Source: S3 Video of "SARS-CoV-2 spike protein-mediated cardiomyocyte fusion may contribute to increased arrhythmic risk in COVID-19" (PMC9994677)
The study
The authors transfect human induced pluripotent stem cell-derived cardiomyocytes (hiPSC-CMs) with a plasmid for the SARS-CoV-2 spike protein, and examine cell morphology, action potentials and calcium handling.

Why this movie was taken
It is one of a set of live calcium recordings comparing untransfected, mock-transfected (empty vector) and spike-transfected cells; this one shows spike-transfected cells. The spike in the calcium experiments carries no fluorescent tag, so the green signal is the calcium indicator dye Fluo-4 (brighter when cytosolic calcium rises). Cells are on fibronectin-coated glass-bottom dishes in Tyrode's solution at 37°C, electrically field-paced at 1 Hz, and imaged with a 40X objective on a Nikon Eclipse Ti light microscope. Single panel, no printed clock or scale bar. The methods give 20 ms per frame for 20 s, which fits the 1000 frames in the file, so the true interval between distinct images is unsure (perhaps about 40 ms). Pixel size is not stated.

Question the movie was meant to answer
How does cytosolic calcium behave over time and across the cells in spike-transfected cardiomyocytes during 1 Hz pacing?

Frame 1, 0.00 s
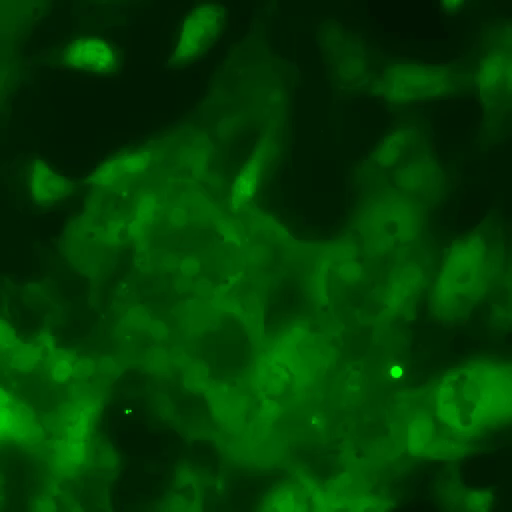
These human stem cell-derived cardiomyocytes form a broad sheet, with detached single cells around its upper edge. Many evenly sized round bodies lie clustered within the sheet, slightly brighter than the cytoplasm around them and without clear cell borders between them; they are probably nuclei. Spike is known to fuse such cardiomyocytes, and infected ones form giant cells with clustered nuclei (PMC8610601), so parts of this sheet are probably syncytia, although closely packed cells remain possible without a membrane or nuclear marker.

In cardiomyocytes generally, each action potential opens L-type calcium channels, and the entering calcium triggers ryanodine receptors to release more from the sarcoplasmic reticulum; SERCA and the sodium-calcium exchanger then clear it. Field pacing at 1 Hz should therefore give one shared Fluo-4 rise per second. The experiment asks whether cells given the spike plasmid keep that rhythm, or show extra, missed, prolonged or local releases. Untagged spike means this frame cannot reveal which cells express it.

One frame cannot fix the phase of the beat. Compact cells at the margin are brighter, from higher calcium, thickness or dye loading. One bright cell at the right contains dark, dye-excluding spaces, probably vacuoles.

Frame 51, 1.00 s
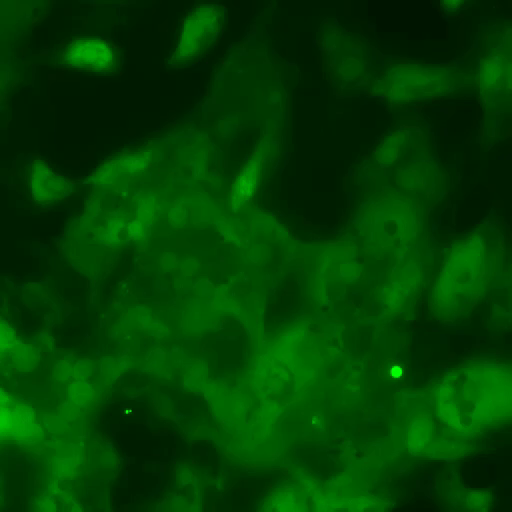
The cardiomyocytes finish clearing calcium from an earlier beat, then go through one broadly shared calcium rise, but local groups do not keep the same timing. Fluo-4 falls until about 0.56 s, climbs within about 0.1 s in the sheet, the vacuolated cell and the detached cells, peaks near 0.72 s and has declined again by 1.00 s. The fast rise and slower fall fit triggered calcium entry and release followed by SERCA and exchanger clearance. Detached cells rise together with the sheet, as expected if the field excites each cell directly.

At the lower left, a round body, probably a nucleus, and an elongated strip near it start bright and fade, whereas an adjacent nucleus is brightest only at about 0.80 s. A nuclear cluster at the upper left of the sheet also outlasts the beat. Nuclear calcium normally lags and decays more slowly than cytosolic calcium (PMC6373492), so some delay is expected, but neighbours this different are probably releasing out of step. On the sheet's right side, a thin branched structure brightens along its lower limb at about 0.76 to 0.92 s. Contraction shifting focus could contribute.

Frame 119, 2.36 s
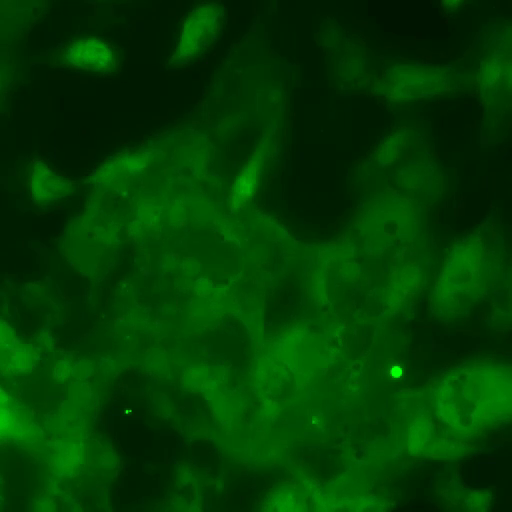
The cardiomyocytes finish recovering by about 1.60 s, then fire a second shared calcium transient. Fluo-4 begins to rise across the sheet and the detached cells at about 1.62 s, 1.00 s after the previous rise, then falls more slowly through 2.36 s. Most cells therefore still follow the stimulus.

Synchrony is lost mainly during recovery. In the mid-sheet, clustered round nuclei brighten with the beat; by 1.92 s the signal has extended through the surrounding cytoplasm to a curved margin, and it lingers past 2.12 s while the rest of the sheet dims. Nuclei and cytoplasm brighten together, so nuclear lag alone does not explain it; delayed release spreading through shared cytoplasm is more likely, with slow SERCA and exchanger clearance possible. A nucleus at the lower left also stays high, and the branched structure right of the sheet's centre is brightest only around 1.92 to 2.12 s. Contraction may shift focus at the thin edges.

The upper-left cluster rises again but less strongly, so its release varies in size. Without controls here, none of this can be assigned to spike.

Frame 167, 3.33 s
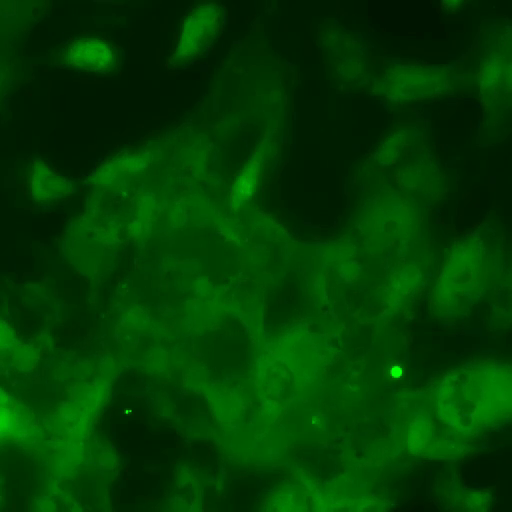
The cardiomyocytes fire a third shared calcium transient, so the stimulus still captures the sheet and the detached cells. Fluo-4 begins to rise at about 2.62 s, 1.00 s after the previous rise, and falls through most cells by 3.17 s. Edges and a bright crescent in the central sheet shift with the beat, which probably reflects contraction and means some local brightening is movement.

Timing is again uneven. A probable nucleus far to the left of the lower gap is already raised from about 2.36 to 2.53 s, while the sheet is at its lowest, so some release occurs between stimuli. A group in the left mid-sheet stays bright to about 2.92 s, after the general peak, and fades by 3.33 s. An elongated strip bordering the lower-left gap becomes prominent around 3.01 to 3.17 s and remains brighter than before this beat. Late sarcoplasmic reticulum release or slow clearance could produce such lags.

The upper-left cluster brightens again and lingers to about 3.01 s, with a strength that varies from beat to beat.

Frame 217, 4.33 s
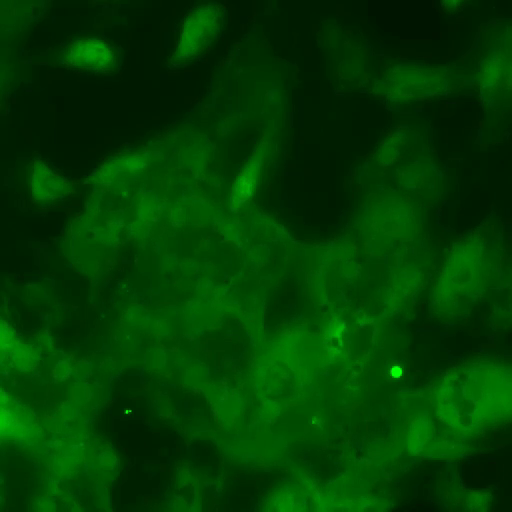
The cardiomyocytes fire a fourth paced transient, while one small region keeps its calcium high long after the beat. Fluo-4 is low at 3.49 s and up across the sheet and detached cells by 3.67 s, about 1 s after the previous rise. The vacuolated cell and its thin process brighten together, then fall quickly by 3.83 s.

The branched structure right of the sheet's centre behaves differently. It shows only faint spots at 3.67 s, flares by 3.83 s, extends along its branches and around a dim, rounded neighbour by 3.92 to 4.17 s, and is only partly recovered at 4.33 s. This staged spread outlasts the contraction, so it favours a local calcium wave over a focus shift. It could be delayed sarcoplasmic reticulum release in a thin myocyte process, or slower IP3-driven release in a non-myocyte.

At the lower left, probable nuclei again brighten late, together with the cytoplasm around them, while the strip beside the gap dims, so its late rise was not sustained.

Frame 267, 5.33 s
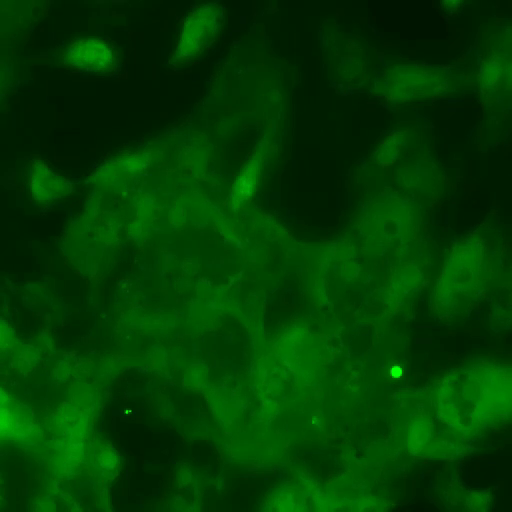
The cardiomyocytes fire a fifth paced transient, while one round body beside the lower-left gap begins a slow calcium rise that ignores the beat. Over about 4.4 to 5.3 s it climbs from dim to one of the brightest objects there and stays bright as the sheet recovers. It may be a small cell or the nucleus of a thin one; a non-excitable cell releasing from IP3-sensitive stores, or a myocyte that has lost capture, could behave this way.

Fluo-4 rises in the sheet, the detached cells and the vacuolated cell with its process by 4.67 s, again about 1 s after the previous rise. The branched structure sits this beat out: its lingering calcium fades through 4.49 s, has largely cleared by 4.67 s, and does not flare again by 5.33 s. After a prolonged discharge, its stores or release channels may need longer than one cycle to recover. Its clear flares followed the second and fourth beats, which hints at alternation but is too few to establish it.

Nuclei left of the gap brighten after the general peak, then the strip bordering it, which stays raised at 5.33 s. It did the same after beat three.

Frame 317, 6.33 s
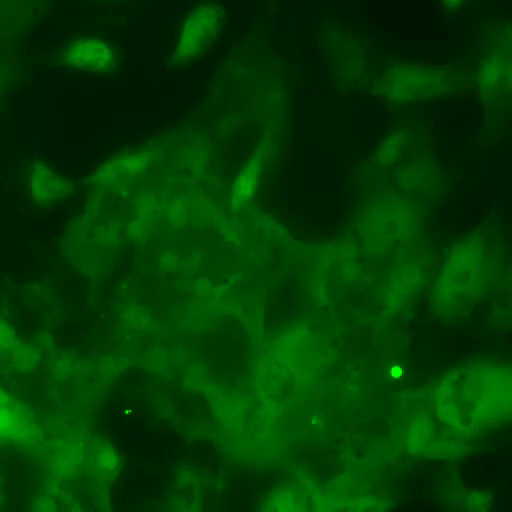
The cardiomyocytes fire a sixth paced transient, and the branched structure that made the local calcium wave stays quiet again. Fluo-4 is low at 5.49 s and raised across the sheet, the detached cells and the vacuolated cell with its process at 5.67 s, about 1 s after the last rise, then decays more slowly. Alternation predicted a flare after this beat; none is evident by 6.33 s, so the wave looks less regular, perhaps depending on store refilling.

In the mid-sheet, a curved margin brightens with the beat, and signal then gathers near its lower end, in nuclei and the cytoplasm between them, at 5.83 to 5.99 s before fading by 6.17 s. The same area released late after beat two. Contraction reshapes this margin, so movement contributes, but the lingering signal fits a second local release.

Beside the lower-left gap, the strip and nuclei raised at 5.33 s are now dimmer. The slow round body is the exception: its calcium stays on a plateau from 5.33 to 6.33 s, through a complete beat, so it is not following the stimulus.

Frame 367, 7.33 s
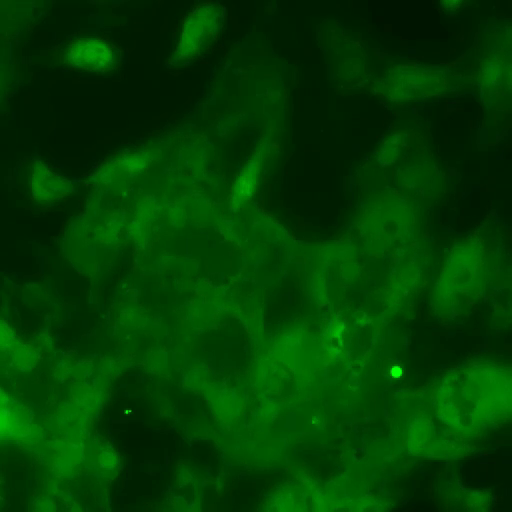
The cardiomyocytes fire a seventh paced transient, and the branched structure releases calcium again after sitting out two beats. Fluo-4 is low in most of the sheet at 6.49 s and up at 6.67 s in the sheet, the detached cells and the vacuolated cell with its process, again about 1 s after the last rise.

The branched structure lights along its lower limb by 6.77 s, intensifies and outlines its dim neighbour by 6.93 to 7.17 s, and is only partly recovered at 7.33 s, when contraction has largely passed. Its clear flares now follow beats two, four and seven, which rules out strict alternation. Because each starts soon after a beat, the beat probably triggers release only once stores or channels have recovered.

Beside the lower-left gap, calcium rises ahead of the sheet: one nucleus from about 6.4 s, others from about 6.5 to 6.6 s, and the bordering strip only by about 6.75 s. That order suggests release between stimuli spreading locally. The slow round body there is past its plateau and starting to fall by 7.33 s.

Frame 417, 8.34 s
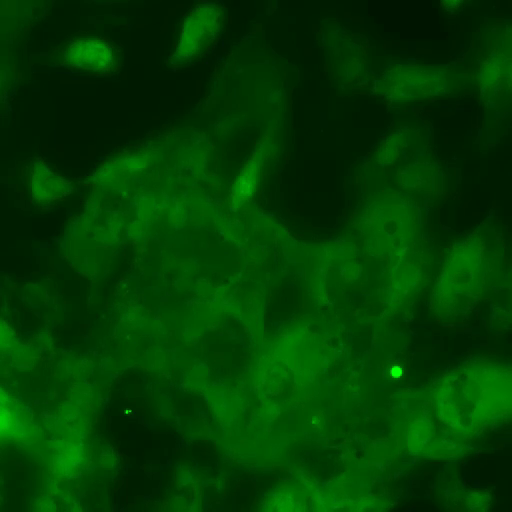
The cardiomyocytes fire an eighth paced transient, and a second thin structure now shows late calcium while the branched one rests. Fluo-4 is low at 7.49 s and up by 7.68 s in the sheet, the detached cells and the vacuolated cell with its process, about 1 s after the last rise, then decays more slowly.

The branched structure clears its previous flare by about 7.68 s and does not fire again by 8.34 s. It has now skipped the beat after each strong flare, which supports a recovery period longer than one cycle. Above it, a narrow strand on the sheet's right side is faint at the beat, grows clearer by 8.00 to 8.18 s as the surrounding sheet dims, and persists at 8.34 s. Delayed store release in another thin process would explain this; whether the two structures belong to one cell is unclear.

Beside the lower-left gap, the slow round body falls steadily through this beat, so its single calcium rise has lasted nearly 4 s, far longer than the paced transients. The lower end of the strip next to it brightens late, by about 7.93 s, and is still raised at 8.34 s.

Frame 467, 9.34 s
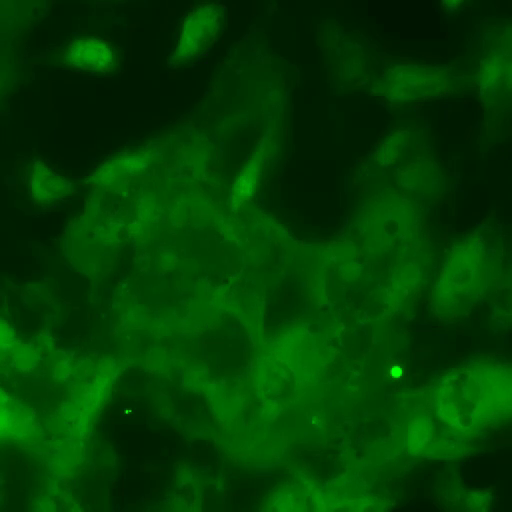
The cardiomyocytes fire a ninth paced transient, but the region beside the lower-left gap rises in sequence rather than together. Fluo-4 is low in most of the sheet at 8.50 s and up by 8.68 s, about 1 s after the last rise. A nucleus at the far left has already brightened by about 8.45 s, again suggesting release between beats. Nuclei nearer the gap follow at about 8.73 and 8.81 s, and the elongated strip bordering the gap from about 8.9 s, staying bright at 9.34 s as the sheet recovers. The order fits a calcium wave crossing shared cytoplasm or a messenger passing between cells, but independent delayed releases would look similar. The strip has released late after beats three, five, seven and nine, every second beat.

The mid-sheet near the curved margin and a left mid-sheet group also stay raised to about 8.93 s. The branched structure shows bright spots by 8.84 to 9.00 s that fade by 9.18 s, a smaller, briefer release than before, perhaps with stores only partly refilled. The narrow strand clears by 8.50 s and does not flare again. The slow round body returns to its dim level by about 9.0 s.

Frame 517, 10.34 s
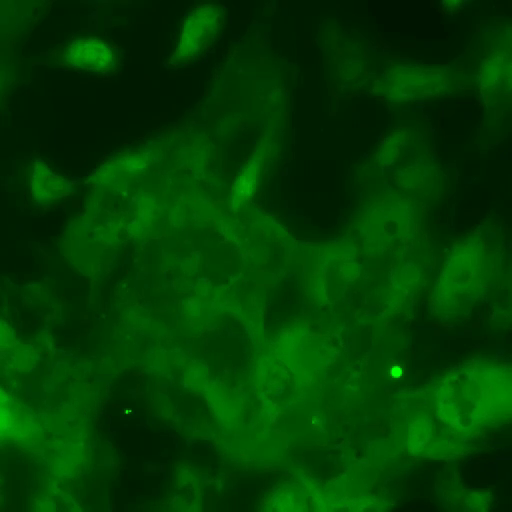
The cardiomyocytes fire a tenth paced transient, and both regions that released late after beat nine now skip. Fluo-4 is low in most of the sheet at 9.50 s and up by 9.68 s in the sheet, the detached cells and the vacuolated cell with its process, again about 1 s after the last rise.

The strip beside the lower-left gap is still bright at 9.50 s, so it enters this beat with calcium not yet cleared. It fades by 9.84 to 10.00 s without a new late rise, as it did after its beat-three release. The branched structure also stays quiet. Release recovering more slowly than the pacing interval could therefore affect several regions, not just one structure.

In the mid-sheet, rounded patches beside the curved margin are clearest at 9.84 s, after the general rise, and linger; another just below them brightens by 10.34 s. That order suggests local release spreading between neighbouring areas, though relaxation moves this margin and independent releases remain possible.

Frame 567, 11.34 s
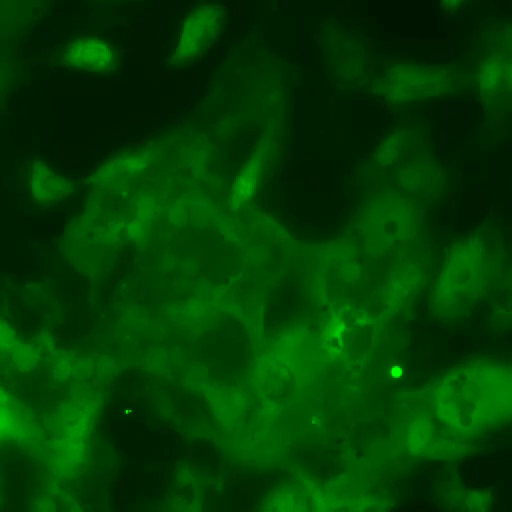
The cardiomyocytes fire an eleventh paced transient, and both regions that skipped beat ten release late again. Fluo-4 is low in most of the sheet at 10.50 s and up by 10.68 s in the sheet, the detached cells and the vacuolated cell with its process, about 1 s after the last rise.

The branched structure is barely visible at that peak. Its left limb and upper spots light by 10.84 s, then signal intensifies and extends along the upper branch and around its dim neighbour by 11.00 to 11.18 s, and is still high at 11.34 s. It again rested one beat, but this flare is much larger than the one after beat nine, so rest time alone does not set its size. The small previous release may have left its stores fuller.

Probable nuclei beside the lower-left gap are bright by 10.77 s, and the bordering strip is raised by 11.09 to 11.34 s. The strip has now released late after every second beat since the third, which supports slow recovery there; the branched structure has kept a different schedule, which argues against one shared trigger.

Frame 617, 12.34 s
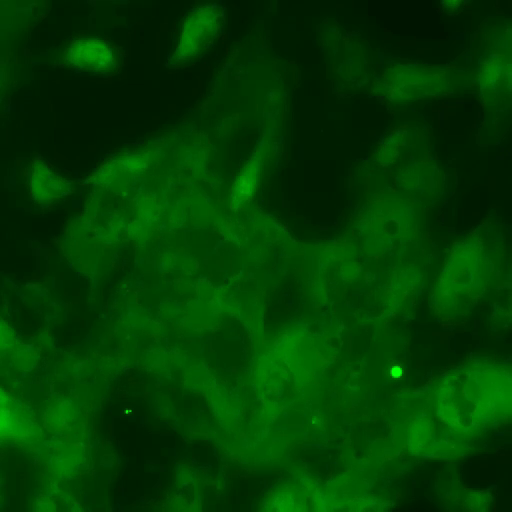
The cardiomyocytes fire a twelfth paced transient, and both late-releasing regions rest again. Fluo-4 is low in most of the sheet at 11.50 s and up by 11.68 s in the sheet, the detached cells and the vacuolated cell with its process, about 1 s after the last rise.

The branched structure's large flare is shrinking at 11.50 s, has cleared by 11.68 s and does not return by 12.34 s. Its flares now follow beats 2, 4, 7, 9 and 11, so the usual gap is two beats with one longer pause. That fits recovery taking more than one cycle but usually less than two. The strip beside the lower-left gap also fades without a new late rise.

In the mid-sheet, a rounded patch brightens with the beat and lingers, and a second beside it becomes clear only by 12.18 s, as the curved margin relaxes. Local release passing to a neighbour could explain that order, but separate delayed releases remain possible.

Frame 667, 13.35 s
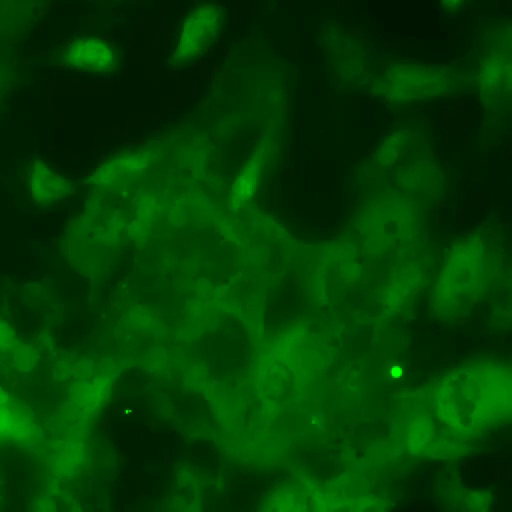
The cardiomyocytes fire a thirteenth paced transient, and the region beside the lower-left gap repeats an ordered rise. Fluo-4 is low in most of the sheet at 12.51 s and up by 12.69 s, again about 1 s after the last rise. One probable nucleus there brightens from about 12.34 s, two more from about 12.45 s, all before the stimulus, and the bordering strip follows from about 12.75 s. The strip is brightest near 13.1 s and still raised at 13.35 s, while most of the sheet recovers. The early start means this release does not need the stimulus. The order, similar to beats seven and nine, favours a calcium wave travelling through shared cytoplasm or between neighbours, though separate delayed releases are not excluded.

The strip has now released late after beats 3, 5, 7, 9, 11 and 13, an every-other-beat pattern that fits slow recovery. The branched structure stays quiet for a second beat after its large flare, so the two regions are not in step and probably recover independently. Its longer rest could reflect deeper store depletion.

A patch in the left mid-sheet also brightens after the general rise, by 12.85 s, and fades slowly.

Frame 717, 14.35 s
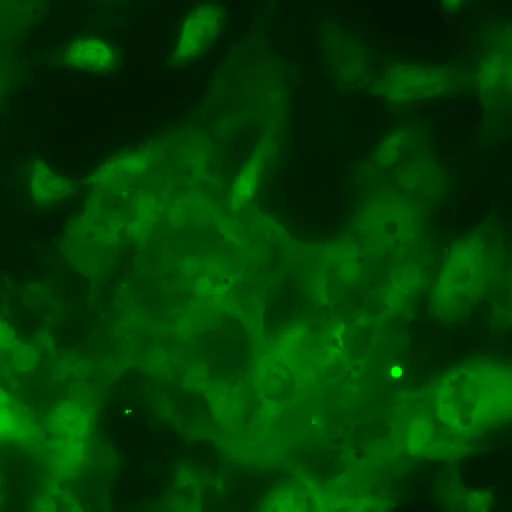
The cardiomyocytes fire a fourteenth paced transient, and the branched structure releases calcium again after resting two beats. Fluo-4 is low in most of the sheet at 13.51 s and up by 13.69 s, about 1 s after the last rise. The branched structure lights in its lower limb from about 13.8 s, then higher along the left limb by 13.95 s, and only later and weakly in its upper branch; it is still raised at 14.35 s. After beat four the lower limb lit last, so the release starts from different sites on different beats, as a wave with shifting origins would. Its flares now come two or three beats apart, and the longer rest did not bring an obviously larger release.

In the mid-sheet, calcium is raised beside the curved margin by 13.77 s, then gathers in neighbouring nuclei and the cytoplasm around them by 13.93 to 14.19 s, with one nucleus lingering at 14.35 s. This late, shifting signal favours local release spreading through the area, as after beats two and six, though the margin also relaxes.

The upper strip beside the lower-left gap fades without a new rise, keeping its every-other-beat pattern, while its lower end and the nuclei there brighten late.

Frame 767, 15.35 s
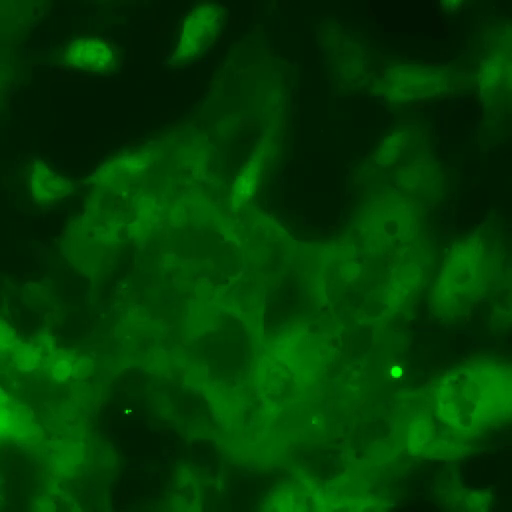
The cardiomyocytes fire a fifteenth paced transient, and late calcium beside the lower-left gap shifts from one group of probable nuclei to another. Fluo-4 is low in most of the sheet at 14.51 s and up by 14.69 s, about 1 s after the last rise. The nuclei that brightened late after the previous beat are already fading, while signal gathers just above them at 14.51 to 14.69 s. Nuclei higher up then light by about 14.75 s and stay bright at 15.35 s as the first group dims. This handover across the beat fits a signal moving through shared cytoplasm or between neighbours, although the stimulus could have triggered the second group directly.

The bordering strip shows no clear late rise, which breaks its every-other-beat pattern. The branched structure clears by 14.69 s and skips this beat, again resting after a flare. In the left mid-sheet, one patch lingers after the beat and a small nucleus near it brightens only around 15.19 s, consistent with brief, separate late releases.

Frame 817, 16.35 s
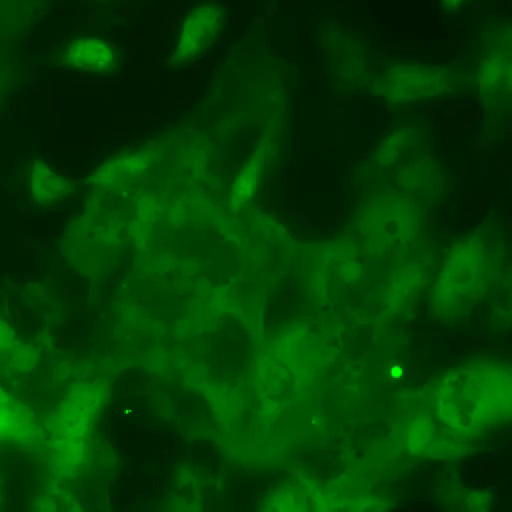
The cardiomyocytes fire a sixteenth paced transient, and late calcium beside the lower-left gap moves on from the nuclei to the bordering strip. Fluo-4 is low in most of the sheet at 15.51 s and up by 15.69 s, about 1 s after the last rise. The probable nuclei that lit after beat fifteen are still bright at 15.51 s, when a faint patch appears just below them. They then dim as nuclei farther down brighten by about 15.75 s, and the strip strengthens through 15.94 to 16.19 s, its lower end last, and stays raised at 16.35 s. This stepwise order again fits a wave moving through shared cytoplasm or between neighbours, though separate delayed releases remain possible. The strip had rested two beats, so its recovery time probably varies too.

In the mid-sheet, an elongated patch of nuclei and cytoplasm brightens by 15.78 s, rounded nuclei beside it stand out to about 16.01 s, and all fade by 16.35 s, consistent with brief late release. The branched structure shows no clear flare for a second beat.

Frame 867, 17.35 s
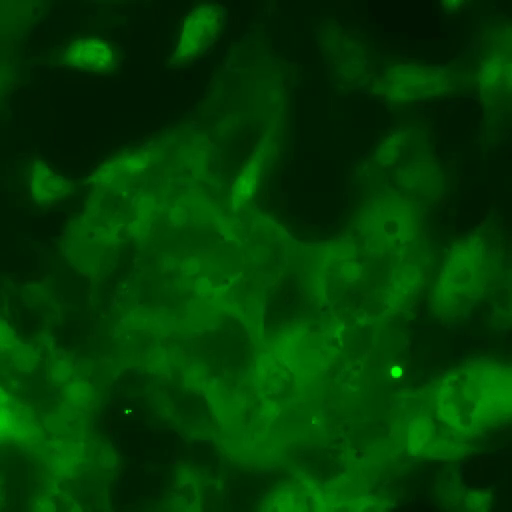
The cardiomyocytes fire a seventeenth paced transient, and a late calcium signal travels through the mid-sheet as the surrounding cytoplasm recovers. Fluo-4 is low in most of the sheet at 16.51 s and up by 16.69 s, about 1 s after the last rise. An elongated patch of nuclei and cytoplasm is bright by 16.78 s. Signal concentrates toward the curved margin by 16.94 s, gathers in nuclei at its lower end by 17.10 s and has mostly faded by 17.35 s. This ordered shift, in an area that also released late after beats 2, 6, 9 and 14, favours a local release wave, although the margin moves as it relaxes.

The branched structure brightens in spots by 16.78 s and is still raised at 17.35 s, with faint signal along its upper branch. It again rested two beats without producing an obviously larger flare, so recovery time alone does not set release size. The narrow strand above it also releases late, brightest around 16.9 to 17.1 s, for the first time since beat eight.

The strip beside the lower-left gap fades without a new rise. Above it, one nucleus brightens at about 17.2 s and the next at about 17.25 s, well after the stimulus.

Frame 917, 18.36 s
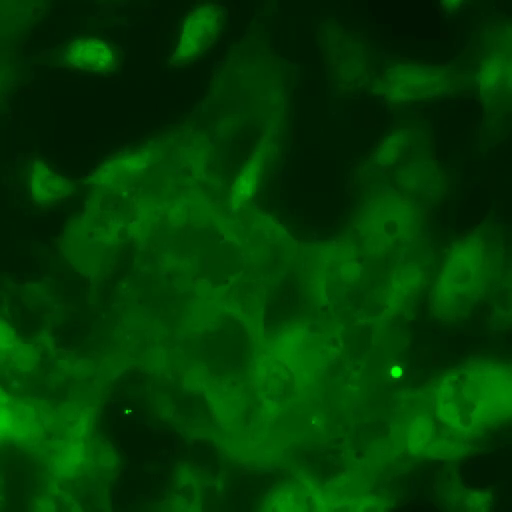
The cardiomyocytes fire an eighteenth paced transient, and late calcium beside the lower-left gap is confined mainly to the lower end of the bordering strip. Fluo-4 is low in most of the sheet at 17.52 s and up by 17.70 s, about 1 s after the last rise. A nucleus that released late after beat seventeen is still raised at 17.52 s but has faded by about 17.74 s. The lower strip brightens only from about 17.82 s and stays raised at 18.36 s, while most of the sheet recovers. The pause and the distance between the two make a direct handover less likely than in earlier beats; the stimulus probably triggered a region that had finished recovering. That lower end has now released late after beats 14, 16 and 18.

The branched structure clears by about 17.70 s and skips this beat. The mid-sheet patches brighten only modestly and fade without repeating the previous ordered wave, so that release also varies from beat to beat. With few late releases, this is close to a plain paced beat for most of the sheet.

